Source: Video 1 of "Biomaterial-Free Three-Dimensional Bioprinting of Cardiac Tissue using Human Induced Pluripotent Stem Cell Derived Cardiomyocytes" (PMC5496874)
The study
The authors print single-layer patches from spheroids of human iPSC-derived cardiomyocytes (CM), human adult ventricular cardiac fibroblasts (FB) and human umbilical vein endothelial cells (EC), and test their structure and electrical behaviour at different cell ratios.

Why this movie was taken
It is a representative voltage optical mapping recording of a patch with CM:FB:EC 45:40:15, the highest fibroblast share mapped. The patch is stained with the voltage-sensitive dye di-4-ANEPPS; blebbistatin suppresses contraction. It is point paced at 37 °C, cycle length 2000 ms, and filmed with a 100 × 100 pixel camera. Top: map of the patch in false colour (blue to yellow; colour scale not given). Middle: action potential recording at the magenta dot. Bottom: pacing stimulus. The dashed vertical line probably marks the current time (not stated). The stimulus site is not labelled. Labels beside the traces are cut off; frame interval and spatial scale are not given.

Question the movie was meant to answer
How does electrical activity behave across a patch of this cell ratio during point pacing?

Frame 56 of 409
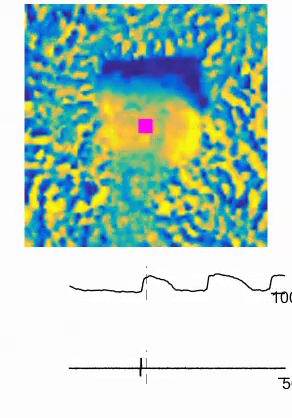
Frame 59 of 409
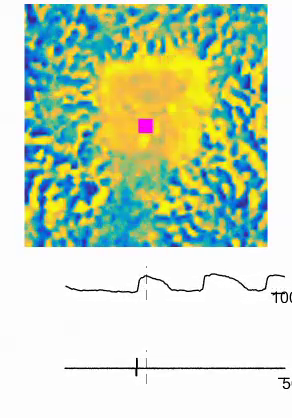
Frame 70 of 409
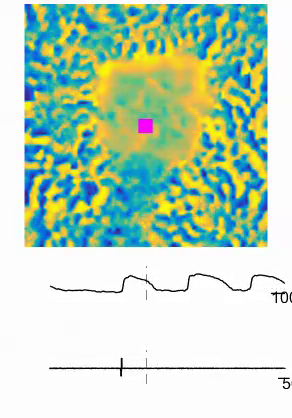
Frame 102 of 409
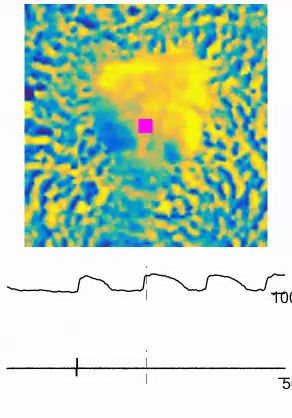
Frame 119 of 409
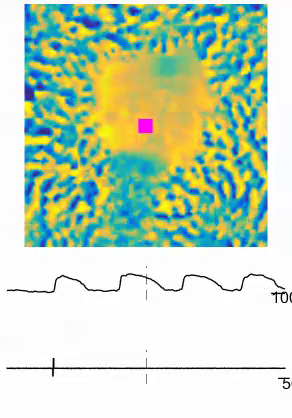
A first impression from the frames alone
A spontaneous run starts after the one captured beat and stops for good around a stimulus that does not capture. Seen: the patch is quiet for about 50 frames and one stimulus launches a wave. Four unstimulated whole-patch beats follow near frames 100, 145, 188 and 232. A second stimulus near frame 252 lands on the late plateau or early repolarisation, launches no front, and no further beat appears through frame 409, about four intrinsic intervals after the last. The gap from paced to first spontaneous beat is close to the later intervals, as if the captured beat set the phase. Inference: this could be triggered, Ca2+-dependent activity started by one beat, or a pacemaker focus that a mid-cycle pulse annihilated or suppressed. A run ending by itself at the same moment is also possible, because there is only one occurrence.

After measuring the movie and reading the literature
Ectopic beats between two heart-patch pacing pulses
In one film of one fibroblast-rich printed human heart patch, a pacing pulse captured, four unpaced beats then spread from sites away from the electrode, and after a second pulse that did not capture the patch stayed silent to the end; with one start and one stop, the film cannot show that the pulses caused either.

The patch is quiet, fires once when paced, then beats four times without a pulse. A second pulse fails to capture and no further beat appears. This sequence is real, but it is one run in one film of one patch, and the tests needed to blame the pulses (sham times, scanned phases, unpaced records) cannot be run here.

A front detector finds five activations and nothing in frames 1-51 or 262-409. The pulses are 200 frames apart, about 10 ms per frame. The paced wave starts at the bottom; all four unpaced beats start 17-31 pixels away. Beats 3-5 share one right-central site and recur about every 43-44 frames, near 2.3 Hz. Focal firing is the simplest reading.

Some results do not fit neatly. Beat 2 starts at another site, the top right, about 4 pixels from where the paced wave ended; its local interval there is 39.7 frames, shorter than later ones. This weakens the idea that the paced beat simply reset one focus, and leaves a latest-site trigger or hidden re-entry open for that beat. The other three start about 30 pixels or more from the preceding end site.

Pulse two arrives when the focus is half repolarised and most of the patch is still higher, so failed capture is ordinary refractoriness. Silence lasts 4.1 cycles, against only 1.2 cycles of quiet before the run. Beat 5 after the pulse mostly lies within the range of beats 2-4. A small region by the electrode lies above it, but did so before the pulse too, and late repolarisation at the focus is marginally above range. An effect of the pulse is neither shown nor excluded. Flat diastole does not separate triggered firing from pacemaking, because drift is of similar size.

The paper partly covers this. Its Discussion mentions arrhythmic activity in fibroblast-rich patches and cites this movie for functional block. Figure 5 and the supplement do not show the run. The nearest outside work is PMC7381987, where human tissues with 10-15% fibroblasts answer 1 Hz pacing but add ectopic beats at 2-3 Hz. Rat cultures burst and pause without pulses (PMC4452796).

What remains is a worked example of a known arrhythmia: four of five beats in a movie called representative were not paced. That the second pulse ended the run is possible, untested and unlikely to be settled from this record.

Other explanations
1) Pulse annihilated or suppressed the focus, about 12%. FOR: timing and lasting silence. AGAINST: n=1, and no convincing pulse effect. Test: level of beat 5 after the pulse against beats 2-4 at the same local phase. At +1 to +3 and +3 to +6 frames it is inside their range at the focus, right, left and main electrode regions. EXCEPTIONS: at the focus +6 to +11, 0.060 against a range of 0.007-0.053; bottom right below range, but already low before the pulse; a small 25-px region by the electrode above range after the pulse (0.96 against 0.77-0.88), but also above range before it. My earlier single comparison also gave +0.12 near the electrode against control values up to 0.10 in size. A further check finds 12 pixels that do not fall across the pulse, against 26, 6 and 0 in beats 2-4 at the same phase. So an effect is neither shown nor excluded.

2) Run ended by itself, about 60%, part of the best explanation. FOR: known in related cultures. AGAINST: coincidence with the pulse; no slowing before the stop (43.1, then 43.8).

3) Re-entry or reflection, about 10%. FOR: pacing-induced, regular, fibroblast-rich; beat 2 begins about 4 px from the last site of the paced wave (1 of 4 gaps). AGAINST: the other 3 of 4 beats begin about 30-34 px from the previous last site; the interior falls to <=2.4% active in every gap examined (windows of 8-16 frames; maximum 6.2% before beat 5). A deep or sub-electrode path is not excluded.

4) Display, drift or motion artefact, <2%: five coherent fronts, background does not fire.

5) Earlier beat just before frame 1: unsupported.

6) Unrecorded stimuli: unlikely; the stimulus trace is flat and beats start off the electrode.

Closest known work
NEAREST: PMC7381987 (opened). SAME: hiPSC-CM engineered tissue with human cardiac fibroblasts; at 10-15% fibroblasts it follows fewer 1 Hz pulses, responds to pacing but shows frequent PVC-like beats with a 2-3 Hz spontaneous rate (called triggered activity in Fig. 4b), and mapping shows ectopic origins at 15%. DIFFERS: not bioprinted, less fibroblast, 1 Hz, multiple sites. LEFT AS NEW: only the particular sequence, one run between a captured and a non-captured pulse 2 s apart followed by silence, seen once.

SOURCE PAPER itself: arrhythmic activity in fibroblast-rich patches stated in words.

PMC4452796 (opened in part): rat monolayers, shifting foci, pauses between bursts of faster beats without pulses.

PMC9541716 (opened in part): murine cultures with irregular intervals, a 6 s pause, shifting origin; no pacing test in the part read.

PMC12900431 (opened in part): phase resetting of hiPSC-CM spheroids by light pulses; nothing on annihilation found by keyword.

PMC5072719 (opened in part): diastolic Ca2+ waves, triggered activity and DADs in paced hiPSC-CMs, some in controls.

PMC5789730 (opened in part): timed pulses that prevent induced tachycardia in mice; different setting.

PMC21500 (bursting rotors) was not available. Single-pulse annihilation of pacemakers and triggered activity is classical; that is from memory, not tested here.

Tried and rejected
Frame 1 decay as the tail of an earlier beat: matches late drift instead. Step near frame 308 as a delayed afterdepolarisation: the background rises too. Pulse effect on beat 5: a hint in a small region by the electrode, above range before the pulse as well and not supported by the pixel count. Visible bridging activity between beats: not seen, although gap 1 has a near-coincident end and start site. Local diastolic ramp: not found. Bottom spot as a source: fluctuates independently of beats and after the stop. Movie as the source of Fig. 5C: outline and timing differ. Two statements in my first draft were wrong and are removed: that every beat begins more than 3 mm from the previous last site, and that the paper is silent on arrhythmia. A check failed (missing module) and was rerun as a check.

